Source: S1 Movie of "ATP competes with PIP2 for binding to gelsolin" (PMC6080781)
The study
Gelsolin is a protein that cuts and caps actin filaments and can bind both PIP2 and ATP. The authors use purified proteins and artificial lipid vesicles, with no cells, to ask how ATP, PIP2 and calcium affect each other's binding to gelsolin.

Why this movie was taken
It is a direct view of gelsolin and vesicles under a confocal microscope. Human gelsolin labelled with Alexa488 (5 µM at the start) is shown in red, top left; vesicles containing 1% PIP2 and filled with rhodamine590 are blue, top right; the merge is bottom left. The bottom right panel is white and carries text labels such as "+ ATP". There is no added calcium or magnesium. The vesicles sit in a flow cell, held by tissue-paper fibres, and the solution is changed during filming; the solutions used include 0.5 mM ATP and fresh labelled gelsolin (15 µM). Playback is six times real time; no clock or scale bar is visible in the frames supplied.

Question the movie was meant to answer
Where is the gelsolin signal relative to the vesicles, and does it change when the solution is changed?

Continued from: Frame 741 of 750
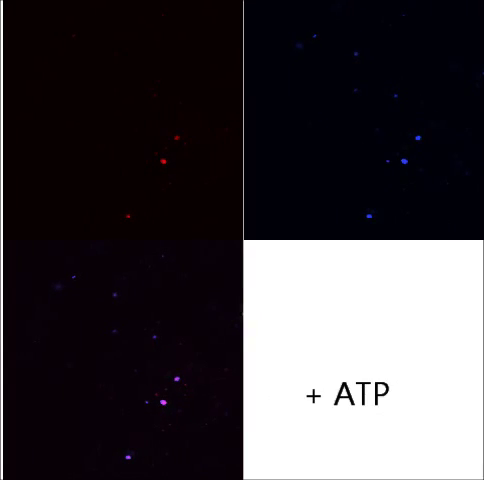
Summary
Gelsolin's basic stretches can hold it on PIP2 membranes, and ATP might weaken that hold by competing for overlapping sites or changing the protein's shape. Times are frame numbers, because no clock is visible.

Gelsolin sat on the largest vesicles from the start (frame 1). Flow and focus shifts then disturbed the field (71–95). Gelsolin began to decline just before the first ATP label (89–95) and fell further during it, most clearly between 115 and 301, when the brightest vesicle lost about 80% of its gelsolin but only a third of its rhodamine. One large vesicle gained gelsolin early in that period. An abrupt further loss at 377 came with handling.

Fresh gelsolin was announced at 435. Gelsolin was strong on several vesicles at 441, and on the close pair it nearly tripled by 451 with similar rhodamine. Focus was shifting in both cases. After that label ended, the largest vesicle lost about a third of its gelsolin before ATP was announced again (585–627). In the second ATP phase (from 631) the lowest bright vesicle dimmed, the largest brightened, and the one above it brightened before fading. Gelsolin remained on all three.

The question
Gelsolin lies on the vesicles: its signal coincides with rhodamine-filled discs (frames 1, 107, 583). Most discs are too small or bright to show more, but on the largest vesicle gelsolin forms a ring around a rhodamine-filled interior (465–535), which favours the membrane. In the authors' companion movie of one larger vesicle, gelsolin forms a clear rim.

Whether the signal changes with the solution is answered only partly. The first ATP phase and the fresh protein gave a fall and a return, consistent with ATP-driven release and rebinding. However, the fall began before the label, gelsolin also fell without ATP labels (485–535, 585–627), and the second ATP phase gave opposite changes on different vesicles. Washout, bleaching, focus shifts and unverified solution arrival prevent assigning the changes to ATP.

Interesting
1. Focus can mimic unbinding. Gelsolin dropped out and returned within a few frames while rhodamine stayed (81–85, 553–557), and blurring removed nearly all of the close pair's gelsolin but half of its rhodamine (457–463). I am sure of the pattern. Unsaturated z-stacks with a membrane dye, and an ATP-free wash, would separate focus, bleaching and release. In the companion movie the rim keeps fading after the bath has stopped dimming, which argues against simple dilution of free protein alone, but the vesicle changes shape and sharpens too.

2. Neighbouring vesicles responded differently in both ATP phases (115–211, 631–741), and some gelsolin stayed throughout. PIP2 content or clustering may vary, or part of the protein may be tightly bound or aggregated. The companion movie also has small rhodamine-filled vesicles without visible gelsolin, which argues against bleed-through and for variable binding. I am moderately sure of the difference, but focus may explain much of it here. Ratio imaging against labelled PIP2, with an ATP titration, would help.

3. One vesicle kept gelsolin with little rhodamine (441–585). It probably leaked dye, perhaps because of flow or, more speculatively, gelsolin binding. I am fairly sure of the mismatch but unsure of its cause. A bulk dye-leakage assay with and without gelsolin, PIP2 and ATP would test it.

